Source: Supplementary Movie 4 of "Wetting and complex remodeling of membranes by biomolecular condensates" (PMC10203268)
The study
The authors mix giant unilamellar vesicles (GUVs, cell-sized lipid vesicles) with liquid-like condensates of glycinin, a soybean storage protein that phase separates in salt solution, and use microscopy to study how the two interact. It is a purified in vitro system with no living cells.

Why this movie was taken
It follows a vesicle-condensate pair after contact has already been established, to look at the membrane-condensate interface over a short time. The vesicle is made of DOPC, a neutral lipid, and the glycinin condensate is at 100 mM NaCl. In the paper's colours, magenta is the membrane (the glycinin experiments use the fluorescent lipid ATTO 647N-DOPE) and cyan is the condensate (FITC-labelled glycinin). Single panel, fluorescence, apparently a confocal section. The printed clock is hours:minutes:seconds and runs from 00:00:00 to 00:01:43 over 70 frames, about 1.5 s apart. The field of view is 18.9 x 18.9 µm (about 0.07 µm per pixel); there is no scale bar.

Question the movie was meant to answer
How does the membrane-condensate interface behave over a period of seconds to about two minutes?

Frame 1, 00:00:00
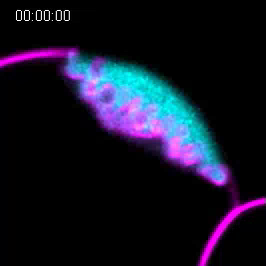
A glycinin condensate about 14 µm long is wetting the outside of a DOPC vesicle, and the membrane beneath it is heavily folded. The protein droplet forms by phase separation and behaves as a liquid, while the bilayer is a fluid, nearly unstretchable sheet that bends easily. Where they touch, affinity between protein and lipid favours more contact area, opposed by bending energy and membrane tension. Wrinkling therefore needs spare membrane area, as other work on glycinin and vesicles also reports (PMC11926106). With no living cells or ATP, any motion must come from these forces, thermal energy or flow in the sample.

The condensate's free surface, facing the external solution, is a smooth cap, as surface tension predicts, and most of it carries no membrane label; only near the contact edge beside the bright bare membrane does one fold reach up to it. On the lumen side, ATTO 647N-DOPE traces a row of lobes and loops about a micrometre across. The loop at the end nearest the neighbouring vesicle encloses FITC-glycinin, suggesting a condensate-filled finger pointing into the lumen. Several others, the clearest near the opposite end, have protein-poor centres and are probably pockets of lumen reaching into the droplet, so the two phases interdigitate. A single section cannot show whether these loops remain connected to the membrane. The bare membrane beside the condensate is smooth, so the folding is confined to the contact. The movie will test whether these folds are fixed or fluctuating.

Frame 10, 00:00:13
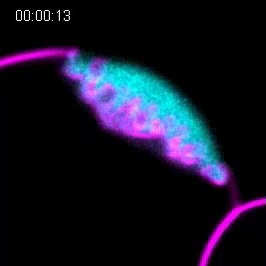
The folded interface largely holds its architecture over these 13 s: the membrane lobes, loops and condensate-filled finger can each be matched to their earlier positions. The protein-poor pocket alternates slightly between rounder and more oval, and a neighbouring loop near the contact edge changes outline a little. These changes show no lasting direction and are close to the resolution limit, so they suggest weak fluctuation at most.

Micrometre-scale bending of a free, slack bilayer in water typically relaxes in a fraction of a second. Folds that last this long are therefore probably held by adhesion to glycinin, with the viscous condensate damping their motion, although membrane tethering or partial gelation of the protein could also do this.

Both edges of the contact stay in place and the droplet cap keeps its curvature, so there is no visible spreading. Wetting seems to be at, or only slowly approaching, a force balance.

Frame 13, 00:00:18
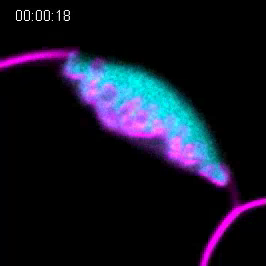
The folded interface looks different at 18 s mainly because the vesicle and condensate have shifted together against the optical section, not because the folds have rearranged. The smooth bare membrane beside the contact moves about 0.1 µm toward the lumen and looks slightly broader over the same few seconds in which the fold image changes along the whole contact. The central loop in the largest lobe becomes clearer, a small ring appears toward the neighbouring vesicle, the condensate-filled finger looks longer, and the protein-poor pocket pales along with other protein-poor gaps. Separate folds bending on their own would not be expected to change in step with each other and with bare membrane.

The pocket's paler centre is therefore no evidence that glycinin is entering it, and the ring is no evidence that membrane is being drawn in. Any independent bending is too small to separate from the shared shift.

Weak motion fits the material: glycinin at 100 mM NaCl has a viscosity in the range of kilopascal-seconds (PMC10539446), about a million times that of water, which should damp micrometre-scale thermal bending almost completely on this time scale.

The contact and the droplet cap keep their shape, so wetting has not visibly advanced.

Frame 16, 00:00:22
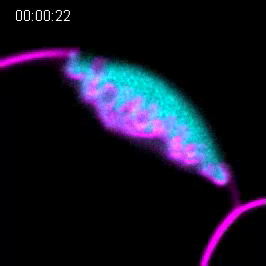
The folded interface is returning to its earlier appearance as the vesicle and condensate shift back together against the optical section. Bare membrane beside the contact goes most of the way back to its earlier position by 22 s. The protein-poor pocket regains part of its contrast, and the small ring toward the neighbouring vesicle loses its clear outline and merges with the adjacent folds. The image at 18 s was thus probably a slightly different slice through the same three-dimensional folds, and neither a loop opening nor one fusing needs to be invoked.

The pair also begins to move sideways by some 0.05 µm, carrying the folds, both contact edges and the cap along with it. Such motion is probably drift of the sample. The bilayer and the glycinin move as one body, as expected if adhesion and a very viscous condensate hold the folds in place. There is still no net spreading or visible unfolding.

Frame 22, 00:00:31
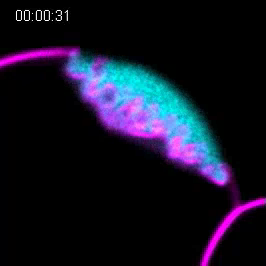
The folded interface keeps its layout through these 9 s, and the fold pattern agrees with that of the opening seconds once the drift of the whole pair is allowed for. The protein-poor pocket continues to darken to its starting level, with other protein-poor gaps changing alongside it, while the bare membrane beside the contact settles back to its original position. That coupling again points to the section returning to its first level, and shows that the pocket is not filling with glycinin.

The condensate-filled finger at the end nearest the neighbouring vesicle regains the rounder outline it had at the start, so this is no sign of a narrowing neck. In the largest lobe the same bright folds persist.

No separate movement of any fold stands out from the shared shift. Adhesion to the very viscous glycinin probably immobilises the folded bilayer on this time scale, although partial gelation would look the same. The contact and the droplet cap show no net spreading.

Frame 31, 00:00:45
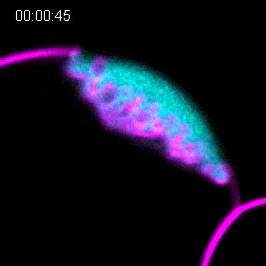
The folded interface again keeps its architecture for 14 s: each main lobe, the protein-poor pocket and the condensate-filled finger can still be matched to their earlier positions within the drifting pair. The pocket pales once, near 42 s, and is dark again by 45 s, at the same time as the bare membrane beside the contact makes a brief excursion and returns. This is another shared shift through the section, so the pocket shows no progressive filling with glycinin. The folds inside the largest lobe show no separate change.

The pocket's lack of drift relative to its surroundings is informative. A free micrometre-sized vesicle in water would typically diffuse several micrometres in this time. In a medium of kilopascal-second viscosity, as measured for glycinin at this salt concentration (PMC10539446), it would move only nanometres. The pocket could therefore be joined to the folded bilayer or simply trapped, and its stillness cannot separate these.

The contact and the droplet cap hold their shape, consistent with wetting near a force balance or approaching it too slowly to see.

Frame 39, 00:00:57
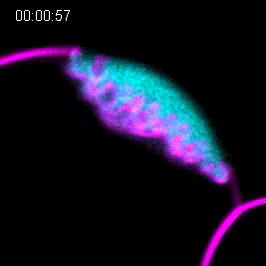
The folded interface is not visibly reorganising; near 55–57 s the vesicle and condensate again step together by about 0.05 µm, which changes how crisply their folds appear. Bare membrane beside the contact shifts outward and becomes narrower at the same time. The oblique fold and the small gap beside it in the largest lobe can look clearer, but the contrast between them stays within its earlier range and does not build up over the interval. No sliding or unbending of the bilayer needs to be assumed.

The protein-poor pocket stays in place within the pair and ends dark, so its content shows no sign of exchanging with the glycinin around it. The folds near the contact edge and the condensate-filled finger also persist.

Nearly a minute in, the contact and the droplet cap keep their shape. A rough guide to how fast folds could relax is viscosity divided by condensate surface tension. Published glycinin values, of order a kilopascal-second and 16 µN/m (PMC10539446, PMC11926106), give about a minute per micrometre, so a motionless interface over seconds is what a very viscous liquid would show even without gelling.

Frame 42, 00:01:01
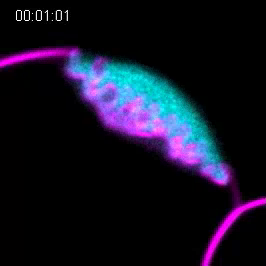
The vesicle and condensate shift back together, and fold contrast softens all along the contact without any fold moving independently. The bare membrane beside the contact returns about 0.1 µm toward the lumen and blurs slightly, while the protein-poor pocket pales. In the largest lobe the small gap beside the oblique fold keeps about the same contrast as before, so there is no membrane fusion or closing of the gap to explain.

The finger at the contact end near the neighbouring vesicle keeps the same balance of ATTO 647N-DOPE between its two sides, so its neck shows no progress toward opening or pinching off. The pocket's paler centre is within its earlier range and again follows the motion of the whole pair, not entry of protein.

The contact and the droplet cap hold their shape. Changes this quick and shared by folded and smooth membrane alike belong to the section through the sample and not to the mechanics of the interface.

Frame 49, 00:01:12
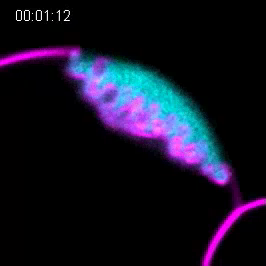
The folded interface looks as it did near 57 s because the vesicle and condensate have come back toward that position in the optical section. The protein-poor pocket darkens, and the bare membrane beside the contact shifts outward again. The oblique fold in the largest lobe and the gap beside it remain as they were, with no measurable reopening, and the pocket still shows no sign of filling with glycinin.

Toward the neighbouring vesicle, the short folds and the condensate-filled finger also keep their layout. The finger's two sides hold the same relative membrane signal, so its neck has not changed detectably.

A pattern that can be recovered after each small displacement is a set of folds carried passively with the droplet. It is not a membrane exploring new shapes by thermal bending. Adhesion to the very viscous glycinin probably keeps it so, and the contact shows no net spreading.

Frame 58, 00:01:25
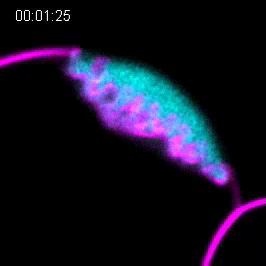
The folded interface is at its steadiest here, holding the same architecture for another 13 s with little shared shift to disturb it. The protein-poor pocket stays uniformly dark throughout, and the oblique fold and the gap beside it in the largest lobe keep their contrast apart from single-frame flicker. Such flicker is no larger than that seen at other times and gives no ground for reading repeated opening and closing of folds.

That the interface is quiet when the section is quiet supports attributing the earlier changes to motion of the pair. Thermal bending of the folds, if it were visible, should have gone on regardless.

Toward the neighbouring vesicle the short folds and the condensate-filled finger persist, with no progress toward pinching off. The contact and the droplet cap keep their shape. Adhesion to the viscous glycinin probably holds the micrometre-scale folds; partial gelation could also contribute to this persistence.

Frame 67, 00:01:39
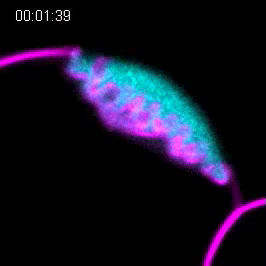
The folded interface still keeps its architecture after 99 s, and no fold moves measurably relative to its neighbours. In the largest lobe, the oblique fold and the gap beside it remain in place with unchanged contrast. The protein-poor pocket pales slightly around 88–92 s and darkens again, in step with a small shift of the bare membrane beside the contact, so it still shows no sustained filling with glycinin.

The condensate-filled finger persists without detaching, and the contact and droplet cap show no net spreading. FITC-glycinin is by now somewhat dimmer throughout the droplet than at the start; with the droplet outline unchanged, bleaching is a more likely cause than loss of protein.

Adhesion to very viscous glycinin remains a likely reason why the folds stay fixed. The movie cannot exclude partial gelation or test whether the folds would relax over much longer times.

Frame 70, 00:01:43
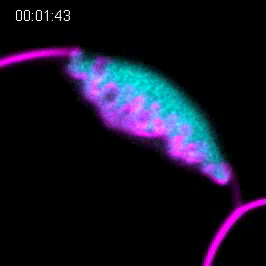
The folded interface ends the movie with the architecture it started with, and these last 4 s add no change beyond a further small drift. The protein-poor pocket is as dark as in the opening frames, so after 103 s there is no lasting entry of glycinin. The short folds toward the neighbouring vesicle and the condensate-filled finger are unchanged.

Over the whole recording the vesicle and condensate travel together by about 0.2 µm, the neighbouring vesicle creeps roughly 0.15 µm further, and the section through the pair wanders a little. Once this shared motion is allowed for, the fold pattern is the same at the end as at the beginning, and no fold shows separate motion that can be told from noise. The folds therefore do not visibly fluctuate on a scale of seconds to two minutes.

The bilayer may still be fluid, since lipids can flow within folds that hold their shape. Adhesion to glycinin of kilopascal-second viscosity (PMC10539446) probably stores the excess area in these long-lived folds. Two minutes in one section cannot tell true equilibrium from very slow relaxation or partial gelation; photobleaching recovery of lipid and protein would test their mobility directly.

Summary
A glycinin condensate wets a DOPC vesicle, and the membrane at their contact stores excess area as folds. Affinity for the protein probably favours contact, while bending energy and tension oppose it.

At 00:00:00 the contact, about 14 µm long, already holds micrometre-scale lobes, a row of protein-poor pockets and a condensate-filled finger, beside smooth bare membrane. All of these, with the contact and the droplet cap, persist to 00:01:43. The folds do not visibly fluctuate. The image does change briefly, most clearly at 00:00:18 and more faintly around 00:00:42, 00:00:57 and 00:01:01. Each time the smooth bare membrane moves by up to about 0.1 µm and protein-poor pockets pale or darken together, so the vesicle and condensate are shifting as one body against the optical section. They also drift together by about 0.2 µm over the recording. Adhesion to a condensate with kilopascal-second viscosity at this salt concentration (PMC10539446) probably holds the folded bilayer in place.

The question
Largely answered. From seconds to nearly two minutes, the folded interface is static: once the shared motion is allowed for, the fold pattern at 00:01:43 matches that at 00:00:00, and no spreading, unfolding, pinching off or filling of pockets is visible. Movements of single folds well below about 0.1 µm, or faster than the 1.5 s frame interval, could be missed. The movie does not show how the folds formed; in a companion recording of another vesicle, a smooth contact becomes rough over tens of minutes. Nor can it tell equilibrium from slow relaxation. Viscosity over surface tension, from published values (PMC10539446, PMC11926106), gives roughly a minute per micrometre, so a purely viscous condensate could look frozen here. Permanent gelation is less likely, because in another companion recording pulling on the vesicle with a micropipette smooths such folds.

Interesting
1. The clearest pocket keeps a protein-poor centre throughout, at about 40% of the droplet's FITC signal, part of which is probably blur from glycinin around it. It could be lumen still connected by a neck, or a closed vesicle trapped in glycinin. I am confident that it persists, but not which it is: in so viscous a medium even a free vesicle would barely move. Z-stacks, or a soluble dye in the lumen with bleaching of the pocket, would test connection.

2. Neighbouring folds are roughly 1–2 µm apart along much of the contact. A preferred spacing might reflect bending stiffness balanced against adhesion or condensate surface tension, frozen in as the folds grew. Confidence is low, because one section and the resolution limit could mimic it. Super-resolution imaging across lipids of different stiffness, salt concentrations and vesicle tensions would test it.

3. The bare membrane between the condensate and the neighbouring vesicle has at most about a quarter of the brightness of that on the other side. Orientation-dependent excitation or membrane tilted through the section could cause this, but the neighbouring vesicle's membrane runs almost as steeply and is bright, which makes orientation alone less likely unless two bilayers overlap there. A true lipid difference is doubtful, since lipids should mix along a continuous bilayer. Rotating the polarisation, z-stacks and a second lipid dye would separate these.

